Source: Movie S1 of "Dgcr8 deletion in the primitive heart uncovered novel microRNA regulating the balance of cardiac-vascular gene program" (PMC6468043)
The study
The authors delete Dgcr8, a gene needed to process most microRNAs, in Mesp1-expressing cardiovascular progenitor cells of mouse embryos using Mesp1-Cre, and examine heart development.

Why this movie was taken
It is the comparison embryo for the Dgcr8 knockout, at embryonic day 9.5. The printed label reads Mesp1 Cre/+; Dgcr8 loxP/+; Rosa26, so only one Dgcr8 copy is floxed and the other stays intact. The Rosa26 reporter is taken to be mTmG, as in the matching figure: Cre removes tdTomato and switches on EGFP, so green marks cells descended from Mesp1-expressing cells. Only green is shown, in a single panel. The printed clock runs from 0 to 14.4 s; many of the file's frames are repeats. The microscope, true frame interval and length of the yellow scale bar are not stated for this movie.

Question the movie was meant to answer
What do the shape, size and motion of the heart look like in an E9.5 embryo that keeps one intact copy of Dgcr8?

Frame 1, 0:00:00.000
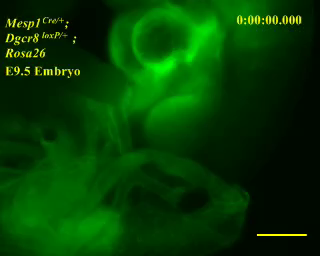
The embryo's heart at E9.5 is a looped tube becoming chambers: an outer layer of cardiomyocytes, an inner endocardium and, between them, cardiac jelly. In normal embryos at this stage, blood passes from sinus venosus through atrium, atrioventricular canal and ventricles to the outflow tract. Pacemaker activity near the inflow spreads between cardiomyocytes, and the resulting calcium rise drives sarcomere shortening. Mesp1-expressing progenitors supply most of these heart cells, plus much vascular endothelium and some head mesoderm, so EGFP marks lineage, not contraction or current Mesp1 activity.

Here Cre should remove only the floxed Dgcr8 copy; the intact one should still support microRNA processing. The embryo therefore provides the reference for chamber form and beating when both copies are lost.

Labelled descendants already enclose a distinct rounded chamber, with a thin EGFP-positive wall around a dark interior, presumably lumen, and strongest signal at its base, where tissue is probably thicker or overlapping. The smooth lobe between this chamber and the probable head may be another heart segment or a pharyngeal arch; motion may help decide. Fainter labelled strands in the head and trunk fit vessels and mesoderm. One frame cannot show whether the chamber is filling, contracting or at rest.

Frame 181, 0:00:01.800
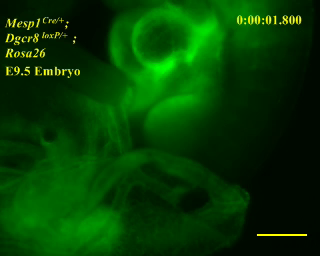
The heart completes one full beat in this interval, in two segments. From 0.3 s the rounded chamber's EGFP-positive wall moves inward on both the free side and the base side; at 0.4 s the wall is broader and the lumen's profile is smaller by roughly a fifth. By 0.5 s the chamber has almost fully recovered. Narrowing from opposite sides fits cardiomyocytes shortening around the circumference after an impulse arrives, then relaxing as calcium is cleared.

The labelled crescent outside the free wall does the opposite. It bulges very slightly outward as the chamber narrows, then moves inward past its resting place, and the tissue between it and the base brightens by several per cent, peaking near 1.2 to 1.4 s. The crescent is therefore probably a second segment that receives blood and contracts about 0.9 s later. Ventricle then outflow tract fits best; in chick hearts the outflow tract widens during ejection and contracts afterwards (PMC3402486). Atrium then ventricle remains possible, and passive emptying could contribute.

The chamber is quiet from 0.5 to 1.8 s, and the smooth lobe toward the head shows no beat, so its identity stays open. Warm E9.5 embryos average about 109 beats per minute (PMC3229565), so this pause suggests a slow heart, perhaps a cooled one.

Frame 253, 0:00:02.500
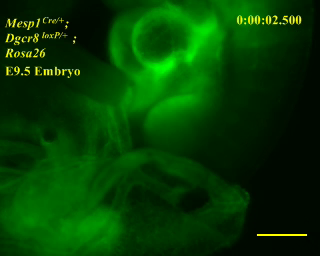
Both heart segments rest for another 0.7 s. The rounded chamber keeps its diameter and thin EGFP-positive wall, the labelled tissue at its base does not pull inward, and the outer crescent has settled back to its resting place after its late contraction.

The clock advances in steps of about 0.1 s and the last beat narrowed the chamber for about 0.2 s, so another should have shown. The chamber has now been relaxed since about 0.5 s, roughly 2 s if the clock is real time, which strengthens the case for a slow rhythm. The cardiomyocytes are probably excitable again, awaiting pacemaker depolarisation that cooling may have delayed. Blocked conduction to the heart segments in view would look the same, because EGFP reports neither voltage nor calcium. The smooth lobe is also still, so its identity stays open.

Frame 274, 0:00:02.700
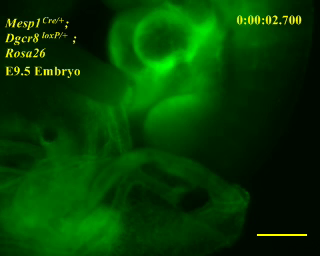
The rounded chamber contracts a second time. At 2.6 s its free wall has moved inward by about 4 per cent of the chamber's width, its labelled band is broader, and the EGFP-rich base has shifted toward the lumen as well. The lumen is about a tenth narrower, and at 2.7 s it is still narrowed but just beginning to ease. The tissue beyond the heart hardly moves, which argues against whole-embryo drift.

A pacemaker impulse has probably reached this chamber about 2.2 s after the last one. Calcium entry lets cardiomyocytes shorten around the circumference, and because their volume is nearly constant, the wall thickens as the lumen narrows; a focus change of the curved wall could add to the broad band. The outer crescent bulges very slightly outward at the same time, as after the first beat. This fits blood, or pressure, passing from the chamber into a following segment, although a push from the moving chamber could look alike. The smooth lobe shows no clear beat.

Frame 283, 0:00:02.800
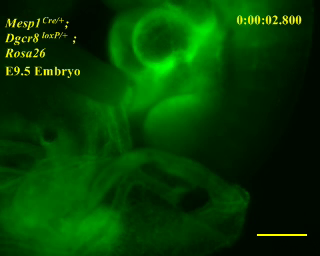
The rounded chamber has relaxed again. Its free wall and base-side margin have moved back outward and its EGFP-positive band has thinned, so the lumen regains nearly all the width it lost. The narrowing lasted about 0.2 s on this clock, and its profile shrank a little less than in the first beat.

Cardiomyocytes would be clearing calcium into the sarcoplasmic reticulum and out of the cell, so that cross-bridges detach while elastic recoil and refilling push the wall out. The quick reversal from more than one side argues against drift and against a one-sided tug. The labelled crescent outside the free wall is still displaced slightly outward as the chamber lets go. It therefore does not move as the chamber's own outer layer would, which supports a separate segment, probably one still filled after the chamber's contraction.

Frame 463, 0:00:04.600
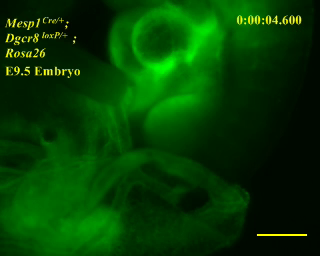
The rounded chamber rests while the outer crescent takes its turn. After the chamber's last recoil just after 2.8 s, the crescent moves inward past its resting place, and the tissue between it and the base brightens from about 3.2 s, peaking near 3.5 s. It then drifts back over roughly the next second. This repeats the sequence of the first beat, about 0.9 s after the chamber contracted.

A second segment therefore probably contracts after the first, with the impulse crossing between them slowly. Outflow-tract myocardium would fit: conduction there is slower than in the ventricles of early mouse hearts (PMC7403774). Atrium followed by ventricle is the main alternative, and passive emptying may help narrow the crescent. The chamber holds its wide, thin-walled form to 4.6 s, about 2.0 s after its second contraction began if the clock is real time, while its cardiomyocytes have presumably recovered their excitability. The smooth lobe shows no beat.

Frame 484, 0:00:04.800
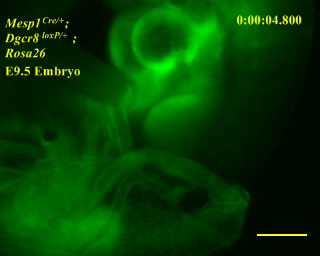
The heart stays at rest. Over these 0.2 s the rounded chamber keeps its relaxed width and thin EGFP-positive wall, and its labelled base, the outer crescent and the smooth lobe all hold position. The two clock steps here were each compared, so a twitch like the earlier ones, with its wall moving inward for about 0.2 s, should have shown at least in part.

About 2.2 s have passed since the second beat began, if the clock is real time, close to the gap between the first two beats. The next impulse is probably due. Slow pacemaker firing fits well: the chamber and the crescent have each contracted once per cycle so far, with no extra beats in either. A block higher up, between the pacemaker and both segments, would still look the same.

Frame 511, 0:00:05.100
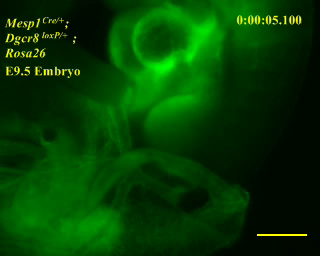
The rounded chamber beats a third time and relaxes within this interval. At 4.9 s its free wall moves inward, the EGFP-positive band broadens and the base-side margin lifts toward the lumen, narrowing the lumen by about a seventh. Half of this is lost by 5.0 s and nearly all of it by 5.1 s. The smooth lobe shows no clear beat.

The repeat of the same reversible movement, from both sides, makes a chance tilt or focus shift unlikely, with calcium probably rising and being cleared within about 0.2 s. Contractions near 0.4, 2.6 and 4.9 s give intervals of about 2.2 and 2.3 s if the clock is real time, slow for a warm E9.5 heart and consistent with a cooled pacemaker or incomplete conduction. The outer crescent again bulges very slightly outward as the chamber narrows. A passive outer layer over shortening muscle should move inward with it, so this favours a separate segment being filled or pushed.

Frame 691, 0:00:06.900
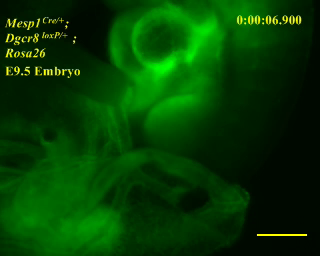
The rounded chamber rests after its third beat while the outer crescent contracts in its turn. The chamber's wall settles the last small distance outward over the first few tenths of a second. The crescent then moves inward past its resting place, and the tissue between it and the base brightens from about 5.5 s, peaking near 5.8 s, again about 0.9 s after the chamber. It drifts back by about 6.5 s. Three such pairings make a fixed sequence more likely than chance movement.

The impulse probably passes slowly from the chamber's muscle to the crescent's, though EGFP shows the motion and not the impulse. The crescent's long, gradual movement contrasts with the chamber's quick twitch, as expected if its muscle conducts and contracts more slowly, the usual pattern in an outflow tract. The chamber keeps its relaxed form to 6.9 s. If the spacing of 2.2 to 2.3 s reflects a steady, slow pacemaker, its next beat should come near 7.2 s. The smooth lobe stays still.

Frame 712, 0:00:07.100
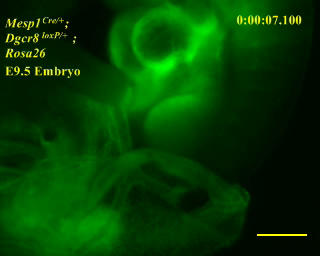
The rounded chamber rests, then probably begins its fourth beat at the very end. At 6.9 and 7.0 s it keeps its relaxed width. At 7.1 s its free wall has moved very slightly inward and the lumen's profile is smaller by about 6 per cent, more than it varies between beats. The outer crescent and smooth lobe have not clearly moved.

About 2.2 s have passed since the third beat began, if the clock is real time, so this onset is in step with the earlier intervals. Pacemaker cells near the inflow have probably just reached threshold, and the first calcium is starting to shorten this chamber's wall. Seeing the start caught partway suggests that contraction takes about a tenth of a second to develop, but one step cannot show how far it will go.

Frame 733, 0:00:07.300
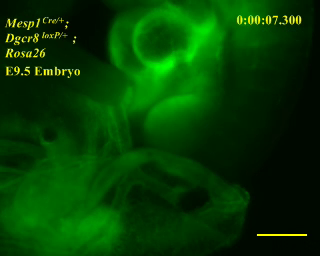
The rounded chamber completes its fourth contraction, at the moment a steady rhythm predicted. By 7.2 s its free wall has moved inward, with a broader, softer EGFP-positive band, and the base-side margin has lifted toward the lumen; the lumen is about a seventh narrower and its profile about a quarter smaller. By 7.3 s the wall has thinned again and recovered most of the way. The outer crescent bulges slightly outward meanwhile, while the smooth lobe shows no clear beat.

Contractions peaking near 0.4, 2.6, 4.9 and 7.2 s give intervals of 2.2 to 2.3 s, or roughly 26 beats per minute if the clock is real time. This regularity favours a slow, steady pacemaker, probably cooled, and weakens the case for irregular firing or random conduction failure. Block passing a fixed fraction of impulses could look equally regular. Inward movement from opposite sides favours active shortening over a pull from a hidden segment, but a single optical view does not measure the heart's output.

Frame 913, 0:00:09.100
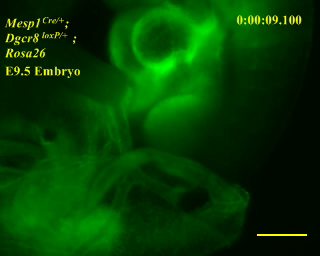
The rounded chamber finishes relaxing from its fourth beat and rests, while the outer crescent contracts. By 7.6 s the chamber's free wall has moved the last small distance outward and its EGFP-positive band has sharpened. The crescent moves inward past its resting place from about 7.8 s, and the tissue between it and the base brightens, peaking near 8.1 s, then settles by about 8.7 s. The crescent has now followed every chamber beat by about 0.9 s.

This one-to-one pairing fits an impulse that passes slowly from the first segment to the second. It also argues against block between them, though not against block closer to the pacemaker. The chamber's fast relaxation with a slower tail probably reflects the last calcium clearance plus elastic recoil and refilling, which EGFP cannot separate.

The chamber then holds its wide form to 9.1 s, about 1.9 to 2.0 s after its fourth onset, and the smooth lobe stays put. A steady pacemaker would bring the next beat near 9.4 to 9.5 s.

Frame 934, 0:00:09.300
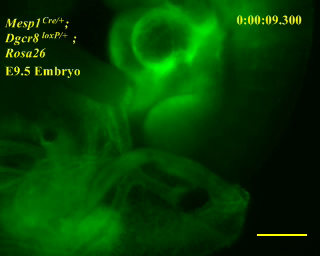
The heart remains at rest. At 9.1, 9.2 and 9.3 s the rounded chamber keeps its relaxed width and thin EGFP-positive wall, and the labelled base, outer crescent and smooth lobe show no movement beyond frame-to-frame flicker. With each clock step compared, a twitch like the previous four should have shown at least in part.

About 2.1 to 2.2 s have passed since the fourth beat began, if the clock is real time, so no early beat has broken the roughly 2.3 s rhythm. The chamber's cardiomyocytes are probably excitable again and awaiting an impulse, while pacemaker cells near the inflow depolarise slowly toward threshold. The stillness cannot separate that from regular conduction block near the inflow, since EGFP marks lineage only. The next 0.2 s is the real test: a twitch near 9.4 to 9.5 s would support a steady, slow pacemaker.

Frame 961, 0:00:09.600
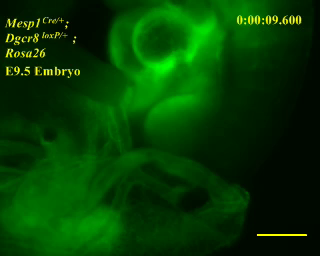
The rounded chamber beats a fifth time, again when a steady rhythm predicted. At 9.4 s the contraction is already about half developed. By 9.5 s the free wall has moved inward, its EGFP-positive band is broader and softer, and the base-side margin has lifted toward the lumen, which is about an eighth narrower. By 9.6 s the band has sharpened and most of the width has returned. The outer crescent shifts slightly outward meanwhile, and the smooth lobe shows no clear beat.

Contractions near 0.4, 2.6, 4.9, 7.2 and 9.5 s give four intervals of 2.2 to 2.3 s, if the clock is real time. Such timing fits a pacemaker whose cells depolarise slowly but steadily to threshold, probably because the embryo is cool. Random conduction failure becomes unlikely, although regular block does not. The broadly similar depth and quick reversal each time suggest consistent calcium release and clearance, since walls on opposite sides close in and release together.

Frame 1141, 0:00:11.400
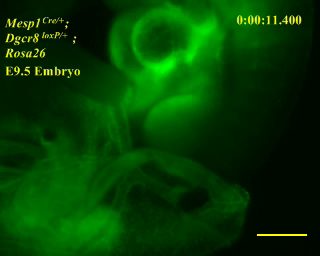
The rounded chamber completes its fifth relaxation and rests, while the outer crescent contracts after it. The chamber's free wall settles a last small distance outward over a few tenths of a second from 9.6 s. The crescent then moves inward, and the tissue between it and the base brightens from about 10.0 s, peaking near 10.3 s and fading by about 11 s. The lag is again about 0.9 s, so the second segment has followed all five chamber beats.

A fixed, slow delay fits conduction through slowly conducting muscle, as in an outflow tract or, less likely, an atrioventricular junction. Emptying of a segment stretched by the chamber's beat could contribute, but the crescent moves in past its resting place, which favours contraction.

The smooth lobe has shown no comparable beat, which favours a non-cardiac structure such as a pharyngeal arch, whose mesodermal core also descends partly from Mesp1-expressing cells. About 2.0 s have passed since the fifth onset if the clock is real time, so the next chamber beat should come near 11.7 s.

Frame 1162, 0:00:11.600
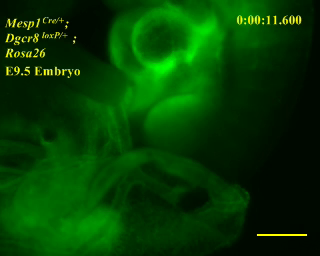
The heart stays at rest. At 11.4, 11.5 and 11.6 s the rounded chamber keeps its relaxed width and thin EGFP-positive wall, and its labelled base, the outer crescent and the smooth lobe hold position within frame-to-frame flicker. With each clock step compared, a twitch like the previous five should have shown at least in part, so no early beat is seen here.

About 2.2 s have passed since the fifth beat began, if the clock is real time, so the roughly 2.3 s rhythm is neither broken nor yet confirmed. Pacemaker cells near the inflow are probably close to threshold while the muscle of both segments waits with low calcium, though EGFP reports neither, and regular conduction block near the inflow would look the same. A twitch near 11.7 to 11.8 s would add a fifth matching interval; a clear miss would point to a dropped impulse or a change in pacemaker rate.

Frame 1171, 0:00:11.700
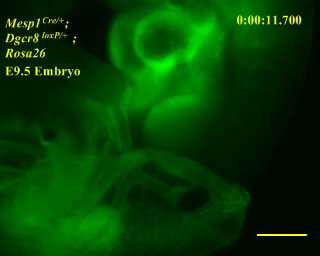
The rounded chamber contracts for the sixth time, on the beat a steady rhythm predicted. Within one 0.1 s step its free wall moves inward, the EGFP-positive band broadens and softens, and the lumen becomes about a seventh narrower. The base-side margin lifts toward the lumen too, as it has in the earlier beats, while the smooth lobe holds position.

Narrowing from more than one side fits cardiomyocytes shortening around the circumference better than a hidden segment pulling one wall, although a focus shift of the curved wall could contribute to the broader band. The outer crescent moves very slightly outward as the chamber narrows, so it again behaves as a separate segment that fills or is pushed when this one contracts.

A contraction at 11.7 s adds a fifth interval of about 2.2 s, if the clock is real time. That supports slow, regular excitation, probably from a cooled pacemaker, though fixed-ratio conduction block remains possible. Relaxation has not yet been seen.

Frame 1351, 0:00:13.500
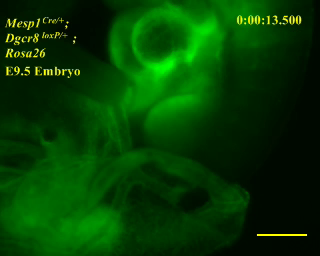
The rounded chamber relaxes from its sixth beat, and the outer crescent then contracts. The chamber has recovered about half of its lost width in the step after the peak and nearly all by 11.9 s: its free wall moves out, the EGFP-positive band thins and the base-side margin settles away from the lumen. Because both sides return, circumferential shortening and release remain more likely than a one-sided tug. Cardiomyocytes probably cleared most of their calcium quickly.

From about 12.3 s the crescent moves inward past its resting place and the tissue between it and the base brightens, peaking near 12.6 s before settling by about 13.2 s. It has now followed each of six chamber beats by about 0.9 s, which fits slow conduction into a second segment, probably the outflow tract.

The chamber keeps its wide form to 13.5 s and the smooth lobe stays put. About 1.8 s have passed since the sixth onset, if the clock is real time, so a steady pacemaker would bring the next beat near 14.0 s.

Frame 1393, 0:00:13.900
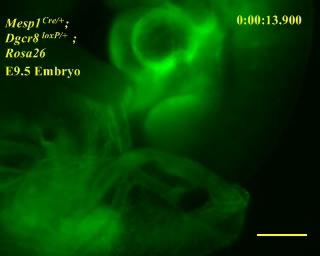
The rounded chamber rests, then probably begins another beat in the last step. From 13.5 to 13.8 s it keeps its wide lumen and thin, sharp EGFP-positive wall. At 13.9 s the free wall has moved very slightly inward and the lumen's profile is smaller by about 5 per cent, more than the frame-to-frame flicker before it. The outer crescent and smooth lobe have not clearly moved.

About 2.2 s have passed since the sixth beat began, if the clock is real time, so the start comes when a steady rhythm predicts. Pacemaker cells near the inflow have probably reached threshold and the chamber's cardiomyocytes are just beginning to shorten, although EGFP shows neither state and regular conduction block would keep the same timing. The fourth beat began with an equally small first step. The clock ends at 14.4 s, leaving room to see whether this narrowing develops, but probably not whether the crescent follows.

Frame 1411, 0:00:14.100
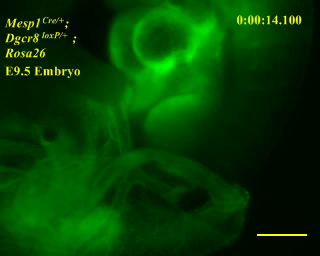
The rounded chamber completes its seventh contraction, on the beat a steady rhythm predicted. At 14.0 s its free wall has moved inward, its EGFP-positive band is broader and softer, and the base-side margin has lifted toward the lumen as in the earlier beats, leaving the lumen about a seventh narrower. By 14.1 s the band has sharpened and most of the width has returned. The outer crescent shifts slightly outward, as at each earlier beat, and the smooth lobe holds position.

Contractions from 0.4 to 14.0 s give six intervals averaging about 2.3 s, or roughly 26 beats per minute if the clock is real time. Pacemaker cells probably reach threshold steadily but slowly because the embryo is cool, though fixed-ratio conduction block still fits. The repeated narrowing and quick return suggest that calcium release and clearance stay consistent from beat to beat, with no sign of the chamber failing over these 14 s.

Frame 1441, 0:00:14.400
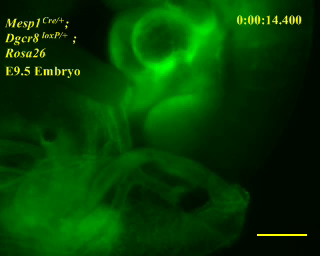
The rounded chamber finishes relaxing from its seventh beat. Between 14.1 and 14.4 s its free wall settles the last small distance outward, its EGFP-positive band thins slightly and the lumen regains about 5 per cent of its profile, most of it in the first step. This repeats the slow tail seen after earlier beats, which probably reflects recoil and refilling after most calcium has been cleared. The outer crescent returns from its slight bulge, but the movie ends before its own contraction would be due.

The movie ends with this reference heart near its resting form: a wide, thin-walled chamber of Mesp1-lineage cells that narrows by about 10 to 15 per cent in diameter every 2.3 s if the clock is real time, followed by a second segment. One intact Dgcr8 copy is therefore compatible with a formed chamber and regular, sequential motion. The slow rate probably reflects cooling, so a knockout should be compared under the same conditions. Pumping output, conduction and the exact identities of the segments and lobe remain unresolved, because EGFP reports lineage alone.

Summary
The E9.5 heart is a looped tube in which pacemaker cells near the inflow normally trigger cardiomyocyte calcium release, shortening and relaxation in sequence along the tube. Here Mesp1-lineage cells, marked by EGFP, form a rounded, thin-walled chamber around a dark, probable lumen. The chamber contracts seven times, near 0.4, 2.6, 4.9, 7.2, 9.5, 11.7 and 14.0 s, about 2.3 s apart, or 26 per minute if the clock is real time. Each time the free wall and the base-side margin move inward, the labelled band broadens, the lumen narrows by about 10 to 15 per cent, and most of this recovers within about 0.2 s. An outer crescent bulges very slightly outward as the chamber narrows, then moves inward about 0.9 s later, after each of the first six beats; the movie ends before the seventh could follow. Two segments therefore probably contract in sequence, most likely ventricle then outflow tract. The smooth lobe never visibly beats and may be a pharyngeal arch. A slow pacemaker, probably cooled, best explains the rhythm, but EGFP reports lineage, not voltage or calcium.

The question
The movie answers partly. In this embryo, with one intact Dgcr8 copy, the heart has a distinct, rounded, thin-walled chamber with a wide lumen and thicker or overlapping labelled tissue at its base (0, 4.6, 11.6 and 14.4 s). The labelled ring is about 1.2 scale-bar lengths across, but absolute size is unknown because the bar's length is not stated. Motion is brief, reversible, regular and sequential, shown best by the chamber at 0.2–0.5, 7.0–7.3 and 11.6–11.9 s and by the crescent at 7.7–8.3 and 12.2–12.9 s. The matching knockout movie also shows a rounded heart beating about every 2.0 s on its clock, so slowness is not special to either genotype. Whole-heart shape, segment identity and pumping output are unresolved, and one embryo gives no normal range.

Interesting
The crescent swells when the chamber contracts and narrows about 0.9 s later. In chick hearts the outflow tract widens during ejection and contracts afterwards (PMC3402486), and early mouse outflow tract conducts slowly (PMC7403774). Confidence is high for the sequence, moderate for two active segments and low for their names, since atrium then ventricle could look alike. Light-sheet imaging with chamber markers and calcium would tell.

The rhythm is slow yet regular; warm E9.5 embryos average about 109 beats per minute (PMC3229565). Cooling probably slows the pacemaker, but block passing a fixed fraction of impulses would look alike. Confidence is high for regularity over seven beats, low for cause. Calcium imaging from inflow to outflow during controlled warming would test both; uniform acceleration with one-to-one activation would favour cooling.

Most chamber relaxation is fast, followed by a small outward creep over a few tenths of a second. This could reflect recoil and refilling after most calcium has been cleared. Confidence is moderate for the creep, low for its cause. Faster imaging of calcium, wall position and blood flow, with inflow briefly blocked, would separate recoil from filling.

